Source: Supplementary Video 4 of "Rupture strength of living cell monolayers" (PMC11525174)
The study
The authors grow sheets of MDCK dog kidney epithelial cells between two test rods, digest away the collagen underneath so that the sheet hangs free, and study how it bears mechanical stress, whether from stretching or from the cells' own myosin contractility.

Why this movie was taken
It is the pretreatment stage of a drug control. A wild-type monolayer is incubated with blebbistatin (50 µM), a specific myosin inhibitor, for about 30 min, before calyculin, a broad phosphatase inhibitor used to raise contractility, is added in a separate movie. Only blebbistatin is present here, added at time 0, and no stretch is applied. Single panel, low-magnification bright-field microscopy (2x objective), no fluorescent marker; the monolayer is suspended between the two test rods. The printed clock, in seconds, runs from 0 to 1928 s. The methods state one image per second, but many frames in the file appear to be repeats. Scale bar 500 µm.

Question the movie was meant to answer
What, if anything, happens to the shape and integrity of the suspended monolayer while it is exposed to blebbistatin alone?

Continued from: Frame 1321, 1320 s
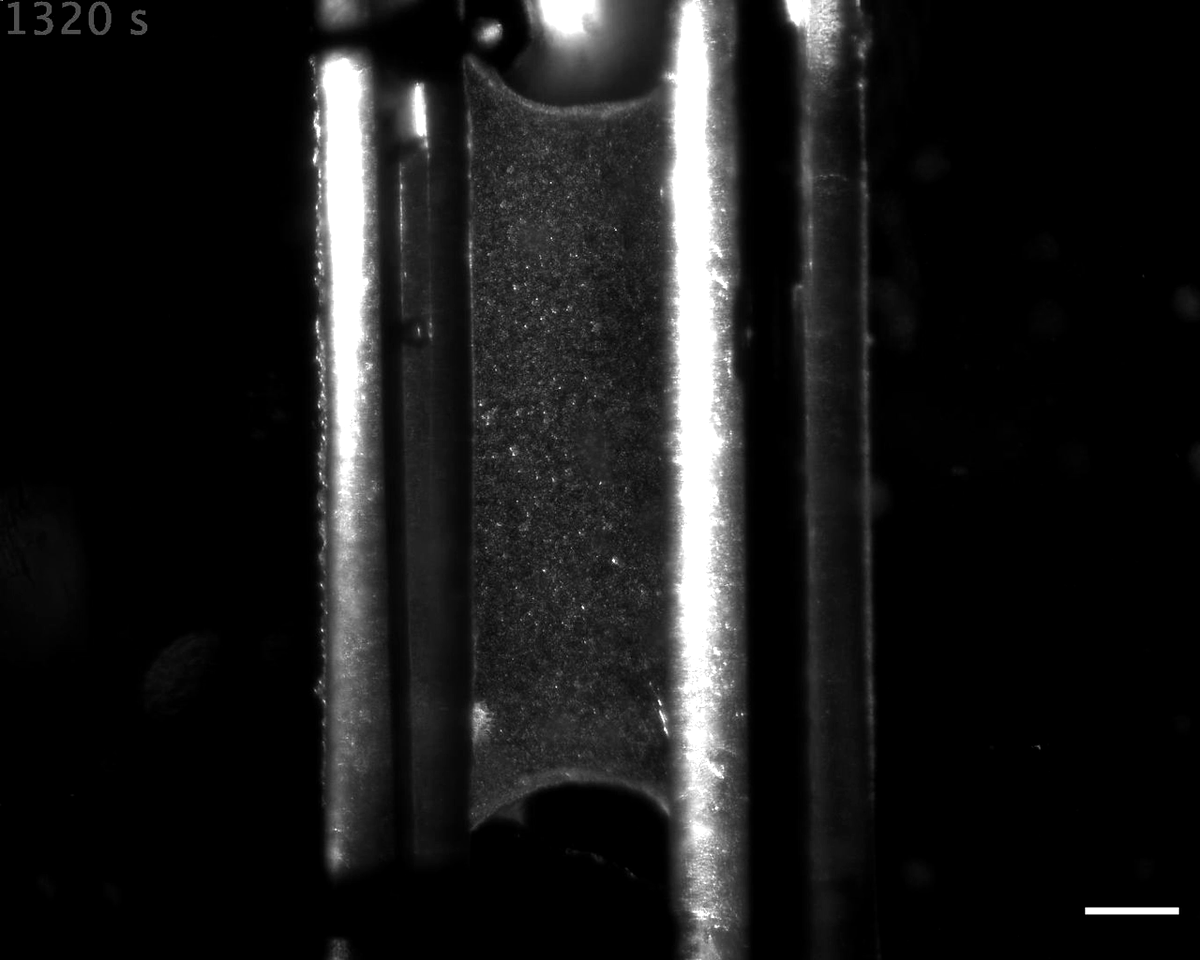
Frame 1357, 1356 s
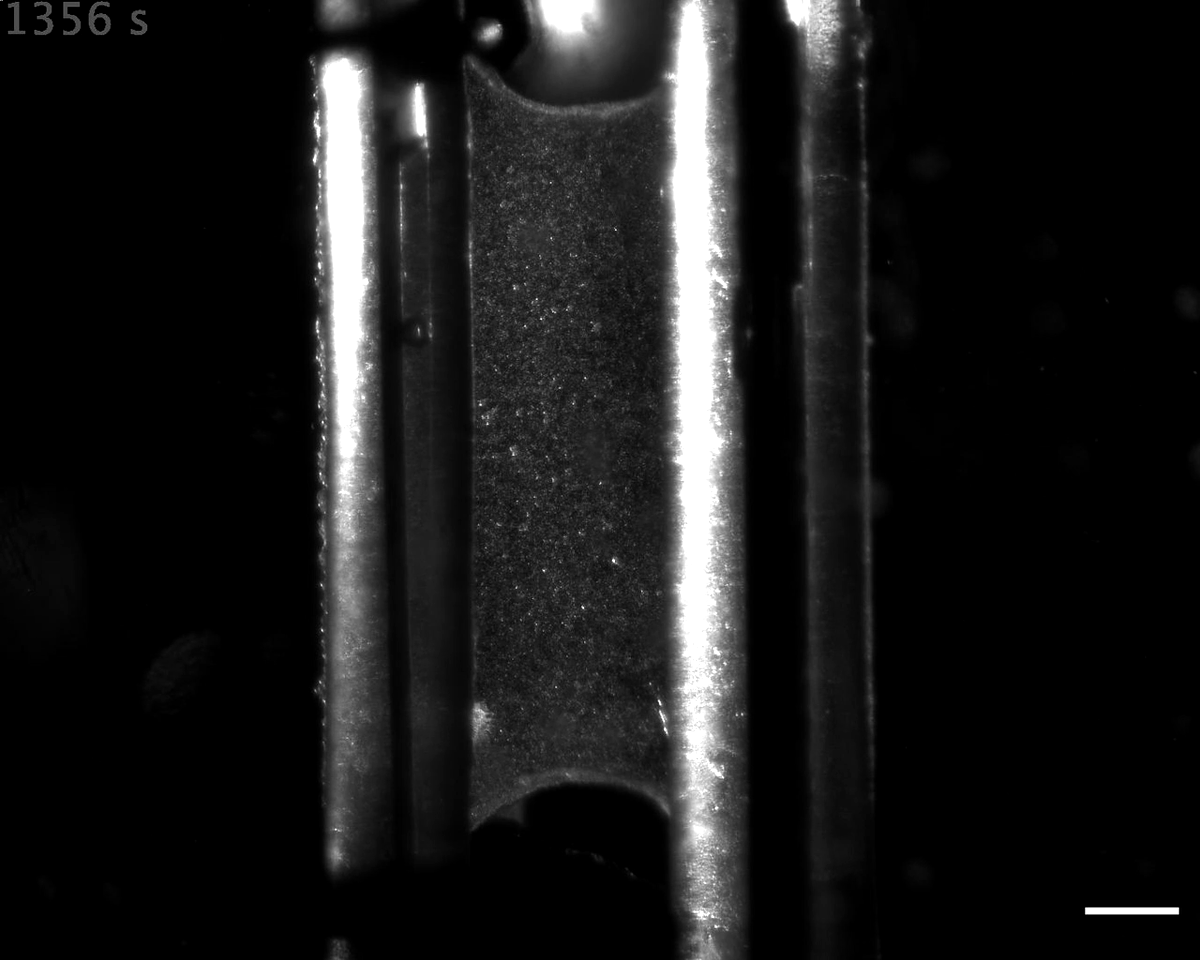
The monolayer did not visibly change over these 36 s, now about twenty-two and a half minutes into blebbistatin. Its cells stay joined to one another and to both rods: the lower free margin keeps its arc, the granules above it hold their spacing, and no gap opens in the sheet.

An undisturbed MDCK sheet with working myosin would probably also look this steady, because resting tension can be balanced by the rods without movement. The stillness is therefore compatible with either active or inhibited motors. It shows that the drug and its vehicle have not disrupted cohesion so far, probably because junctions, keratin and remaining actin stay connected. Whether myosin is inhibited well enough to matter can be judged only when calyculin challenges the sheet, which this movie does not show.

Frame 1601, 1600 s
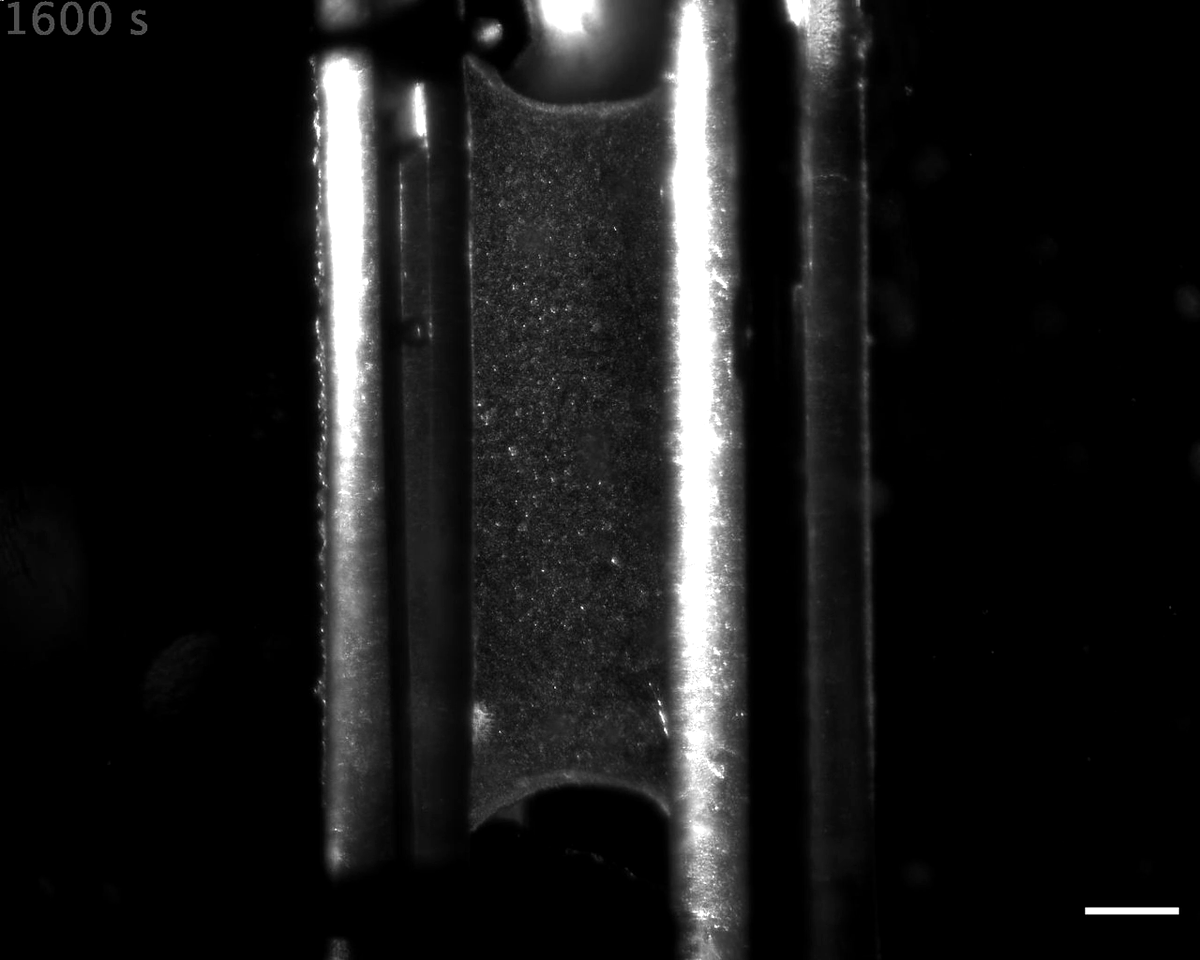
The monolayer stays continuous but its outline is easing outward, now nearly 27 minutes into blebbistatin. In these four minutes each free margin moved out by about 5 µm, bringing the total to about 22 µm, or one to two cell widths, and the interior shifted another 4 µm toward the darker rod. The bows are shallower than at drug addition, and both rod attachments hold.

I earlier took the late margins as the test of whether passive elements alone hold the outline. They have moved, so part of the bow probably depended on tension that has since fallen, while most of its curvature persists. Reduced myosin pull is the likely cause, but slow creep under constant load remains possible.

The sheet also scatters about 2% less light relative to a rod, without its granules becoming blurred, so defocus is not an obvious explanation. Cells may have thinned a little as the sheet extended, or the surface tilted. Cadherin and desmosomal contacts, with keratin and actin, are probably accommodating the extension.

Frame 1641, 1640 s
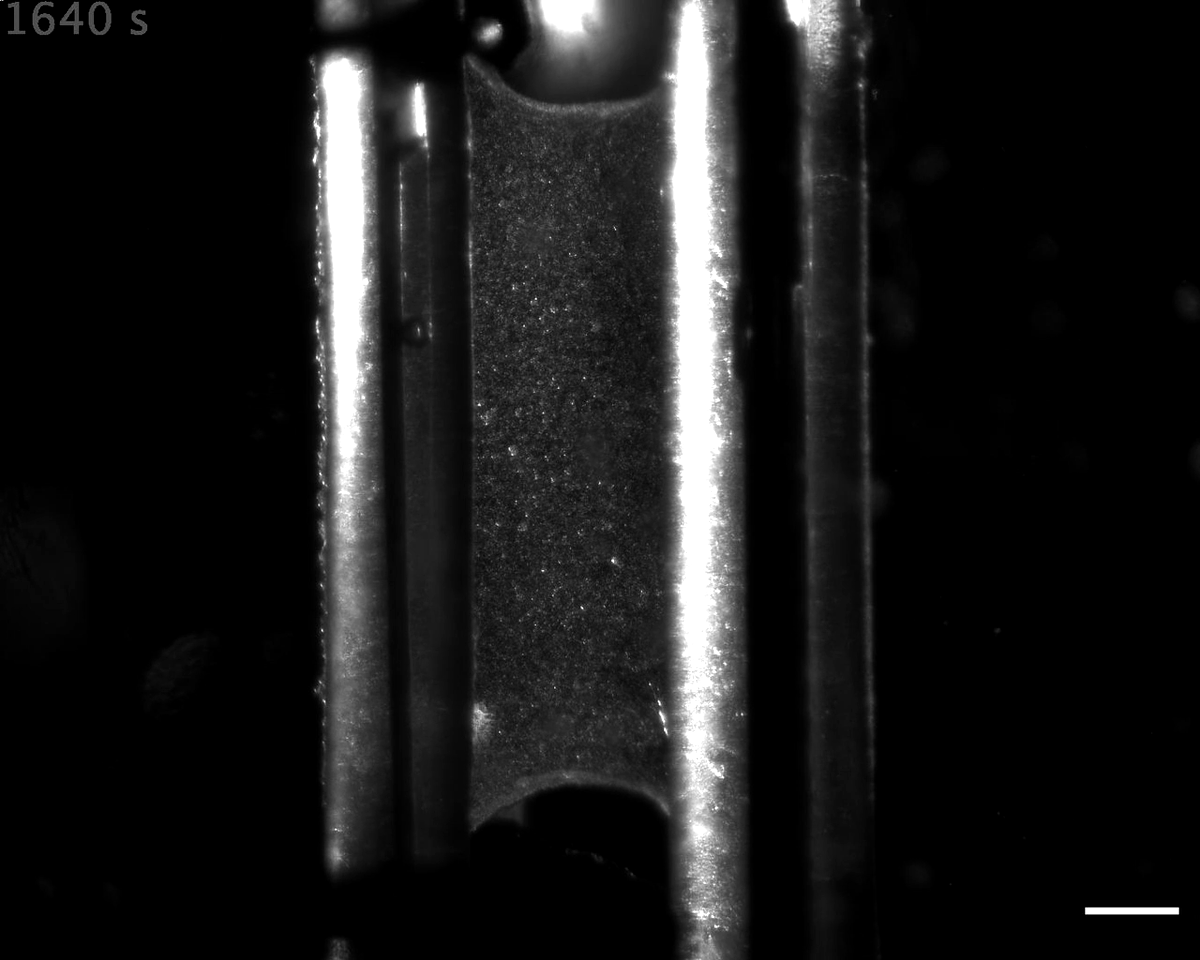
The monolayer did not visibly change over these 40 s, now just past 27 minutes in blebbistatin. Each free margin moved outward by only about 1 µm, the granules hold their spacing, and no gap opens where the lower margin meets either rod, the corners where stress would probably concentrate if the sheet were loaded.

The slight loss of scattering from the sheet does not progress here and no granule leaves its place, so this interval gives no sign of cells being shed; gradual thinning would be too slow to show. The interval rules out a visible tear or recoil, but not slow loss of tension. Cadherin and desmosomal contacts, with keratin and the remaining actin, are probably still keeping the sheet continuous, while the extent of myosin inhibition stays unmeasured.

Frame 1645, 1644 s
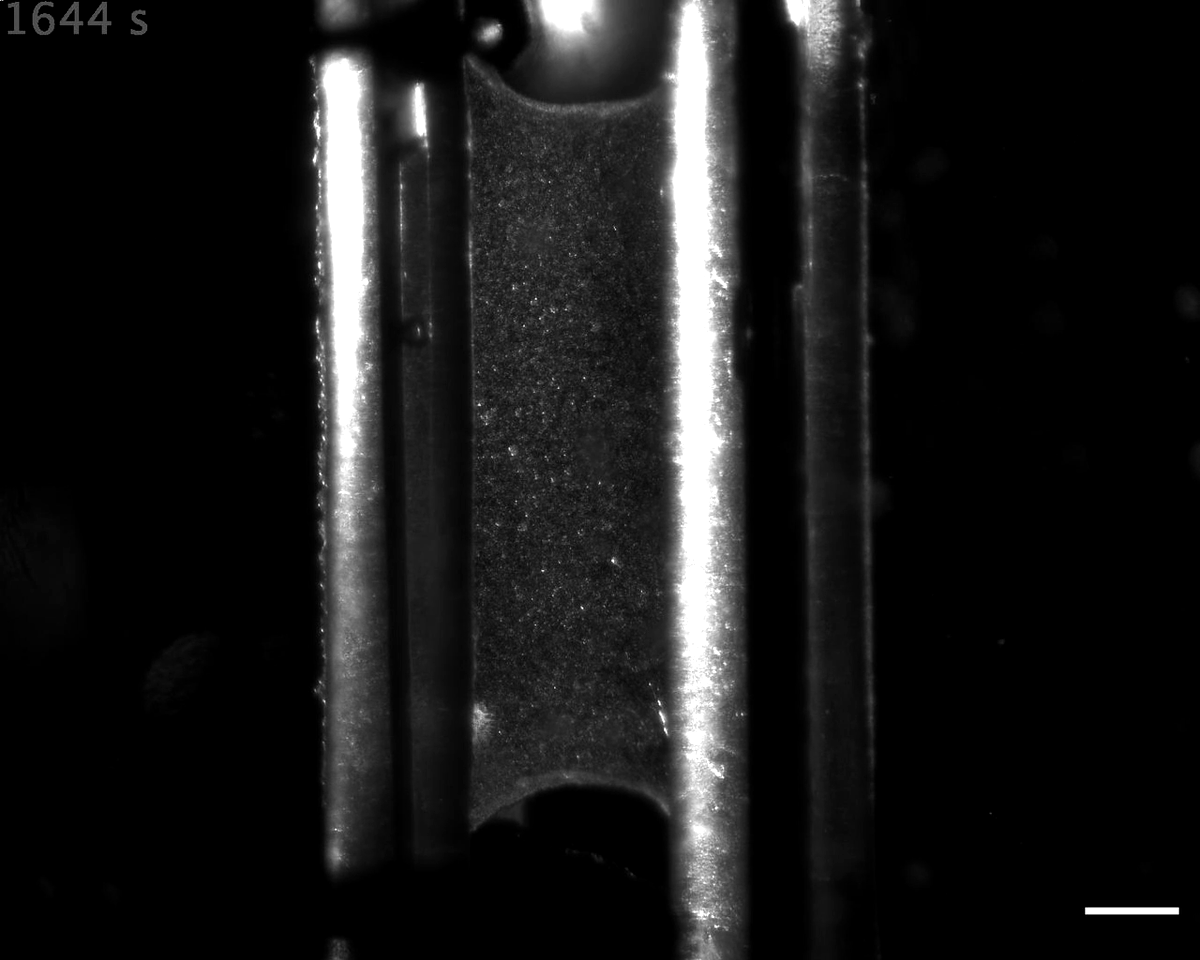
The monolayer did not visibly change over these 4 s, a little past 27 minutes in blebbistatin. Its cells stay joined to one another and to both rods: the lower free margin keeps its arc down to each rod, the granules above it hold their spacing, and no gap opens between them.

The interval is long enough to exclude an abrupt tear or a recoil large enough to see at 2x, but too short to reveal slow creep or a gradual loss of tension. Cadherin and desmosomal contacts, with keratin and the remaining actin cortex, are probably still holding the sheet at the width the rods impose. The stillness adds nothing new about how fully myosin is inhibited.

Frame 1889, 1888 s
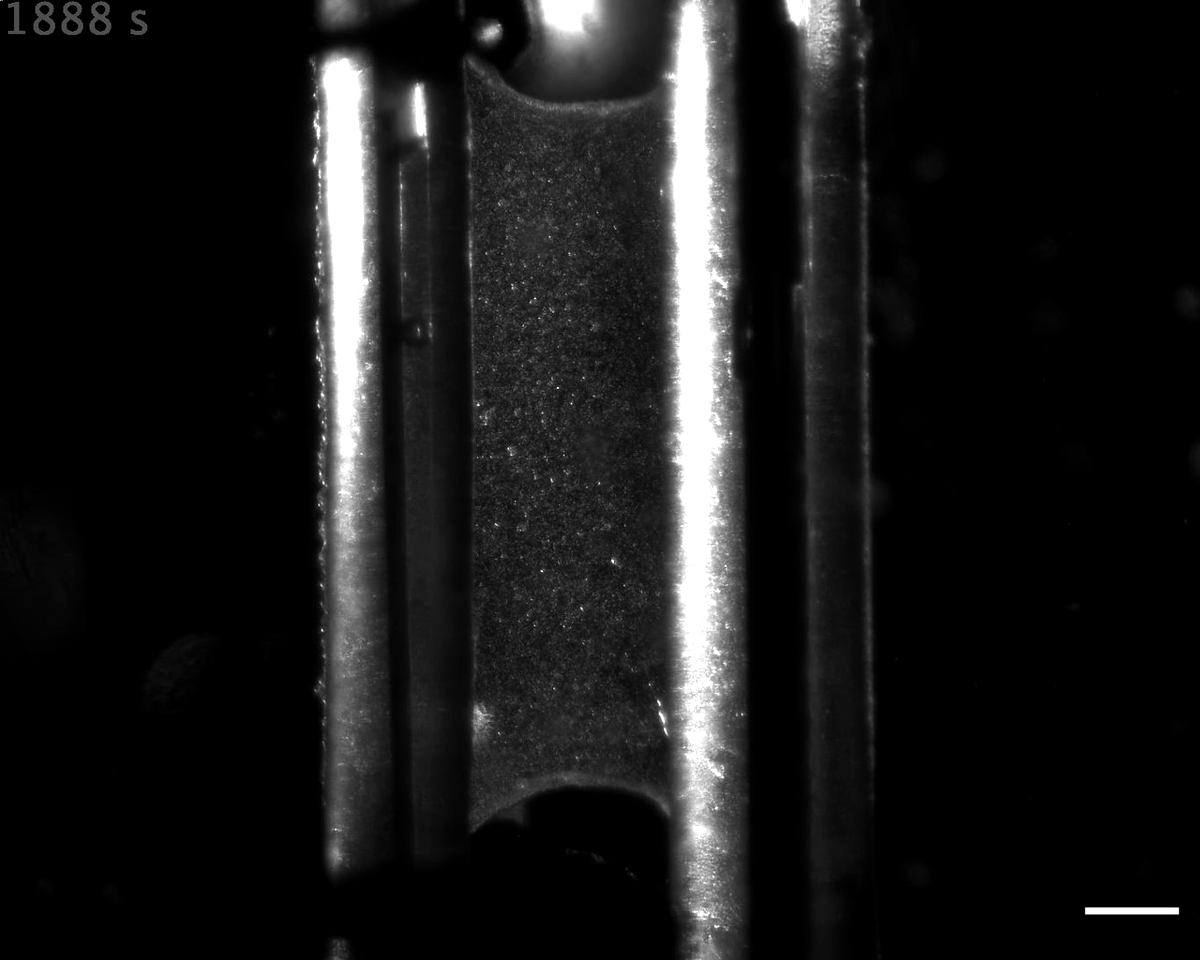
The monolayer stayed whole while its free margins relaxed further over these four minutes, reaching about 31 minutes in blebbistatin, essentially the full pretreatment. Each margin moved out by 5-6 µm, at least as fast as in any earlier stretch, for a total of nearly 30 µm. The middles advance more than most of the tissue close to the rods, so the bows flatten slightly. No tear or retraction appears along the way.

The tissue parallel to the rods has lengthened by about 1.1% overall, more steeply toward the two free ends than in the middle. Relaxation concentrated near the free margins is plausible because the rods restrain the sheet least there. A gradual outward movement that has not levelled off suggests tension slowly redistributing in a viscoelastic tissue, probably as myosin pull falls, and not an elastic recoil.

Blebbistatin at this dose and duration is therefore accompanied by slight reshaping but no visible break. Cadherin and desmosomal contacts, with keratin and actin, probably hold the sheet together. It enters the calyculin test whole, so a later rupture could not be blamed on visible damage from this step.

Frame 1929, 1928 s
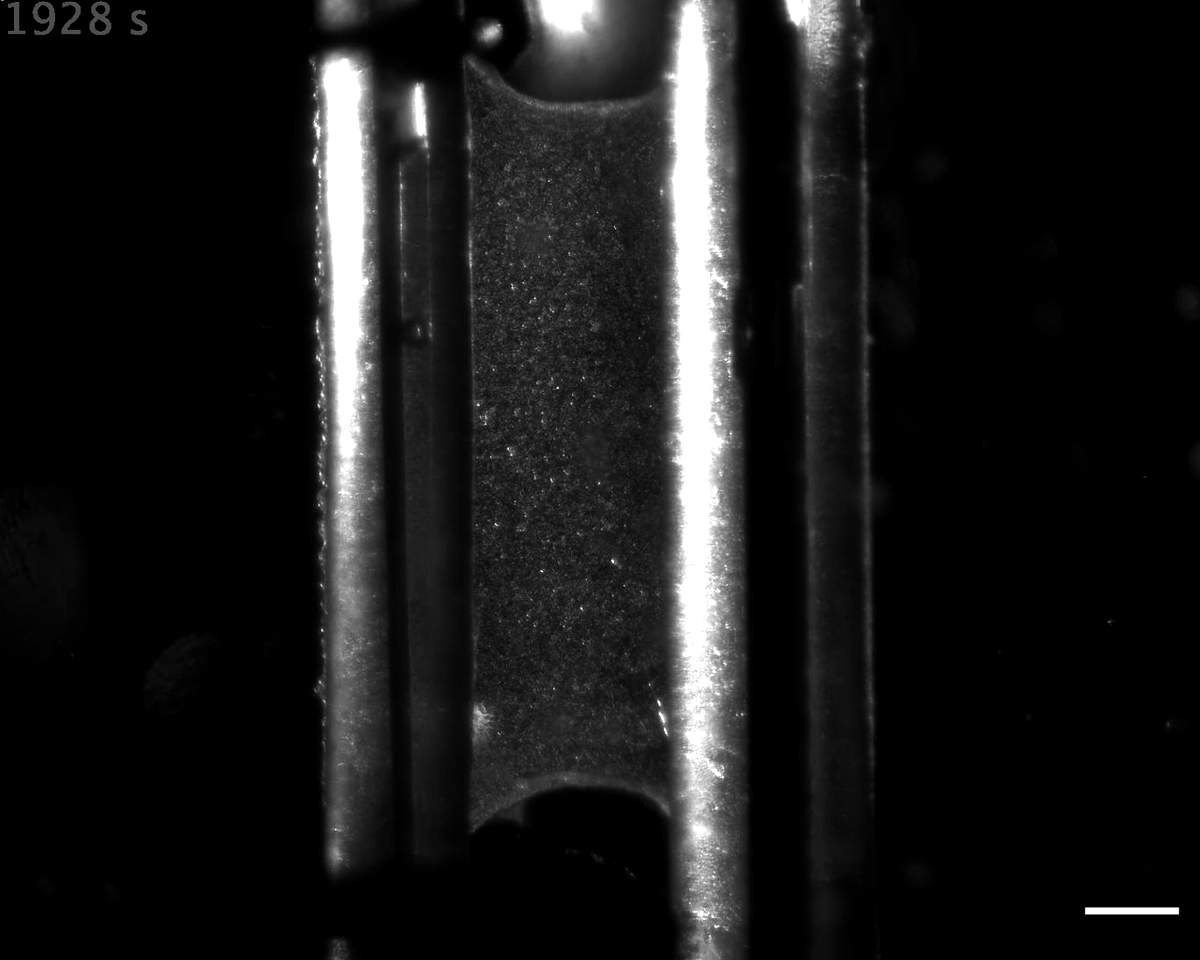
The monolayer moved by only about 1 µm over these last 40 s, ending the pretreatment at about 32 minutes in blebbistatin with its cells still joined to one another and to both rods. The lower margin shows no late tear, peeling or recoil.

For the movie's question, the answer has two parts. Integrity is preserved at this resolution: no hole or detachment formed. Shape changed slightly: since drug addition the middle of each free margin has moved outward by about 30 µm, shallowing both bows, while cells between them shifted by a similar distance toward the darker rod, which itself stayed in place.

Falling myosin tension is the most likely reason for the outward movement, since it would loosen both rim and sheet, but creep and swelling are not excluded and no force is measured. Cadherin and desmosomal contacts, with the actin and keratin networks they anchor, probably kept the cells coupled through it. Whether inhibition is effective awaits the calyculin challenge.

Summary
This MDCK monolayer hangs between two rods without collagen, so cadherin junctions, desmosomes and their actin and keratin networks must carry load from cell to cell. Myosin II normally adds tension by pulling on cortical actin; blebbistatin should weaken that pull. At 0 s the sheet is continuous, with two free margins bowed inward. It remains attached and without visible tears through 568, 972, 1356 and 1928 s.

The sheet nevertheless moves slowly. For about the first five minutes the margins hardly shift. Their middles then creep outward in opposite directions, by about 3-7 µm at 568 s, 9 µm at 972 s, 17 µm at 1356 s and 30 µm by the end, without levelling off. The parts close to the rods mostly move less, so the bows become shallower, and the tissue lengthens by about 1.2% parallel to the rods. Meanwhile the interior drifts about 30 µm toward the darker rod, although the rods stay put. This probably reflects reduced contractility, although tension was not measured.

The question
The movie clearly answers the integrity part: exposure to blebbistatin for about 32 min causes no resolvable hole, tear or detachment. Shape changes slightly: both free margins relax outward and the interior shifts sideways, while the overall form persists. Opposite movements of the margins rule out simple image drift. The cause is less secure, because there is no vehicle-only, unstretched sheet. Two companion movies fit a loss of contractility. In a different sheet given calyculin alone, both margins moved inward by roughly 10-30 µm in the first four minutes. In the follow-on movie of this sheet, calyculin after blebbistatin produced no such retraction: the margins continued outward for about 50 min, then stopped, and the sheet was still whole at about 100 min. This movie alone cannot show that protection.

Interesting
First, the outward creep of the margins could mean that myosin pull helps maintain their bow, with passive elasticity slowly resetting the shape. I am confident in the movement, moderately so in the cause; slow creep or cell swelling could contribute. Vehicle controls, the inactive blebbistatin enantiomer and force measurements on the rods would test this.

Second, the sheet scatters less light relative to a rod, by about 9% in its upper half and 5% in its lower half, without its granules blurring, and the lower rim fades and narrows slightly. Cells may thin as the tissue extends, and curled edge tissue may unroll. Confidence is low, since tilt or altered surface texture could dim them. Confocal cross-sections with labelled actin and myosin would distinguish these.

Third, the deformation is uneven. Lengthening parallel to the rods is about 3% in the half-millimetre next to each free margin but under 1% in the middle, as expected where the rods constrain tissue least. The sideways shift implies stretching toward the brighter rod and shortening, tilting or slipping beside the darker one, perhaps from uneven contractility, thickness or attachment. A sideways drift of granules also appears in the calyculin-alone sheet, so it need not be specific to blebbistatin. Tracking labelled nuclei in three dimensions would test it.

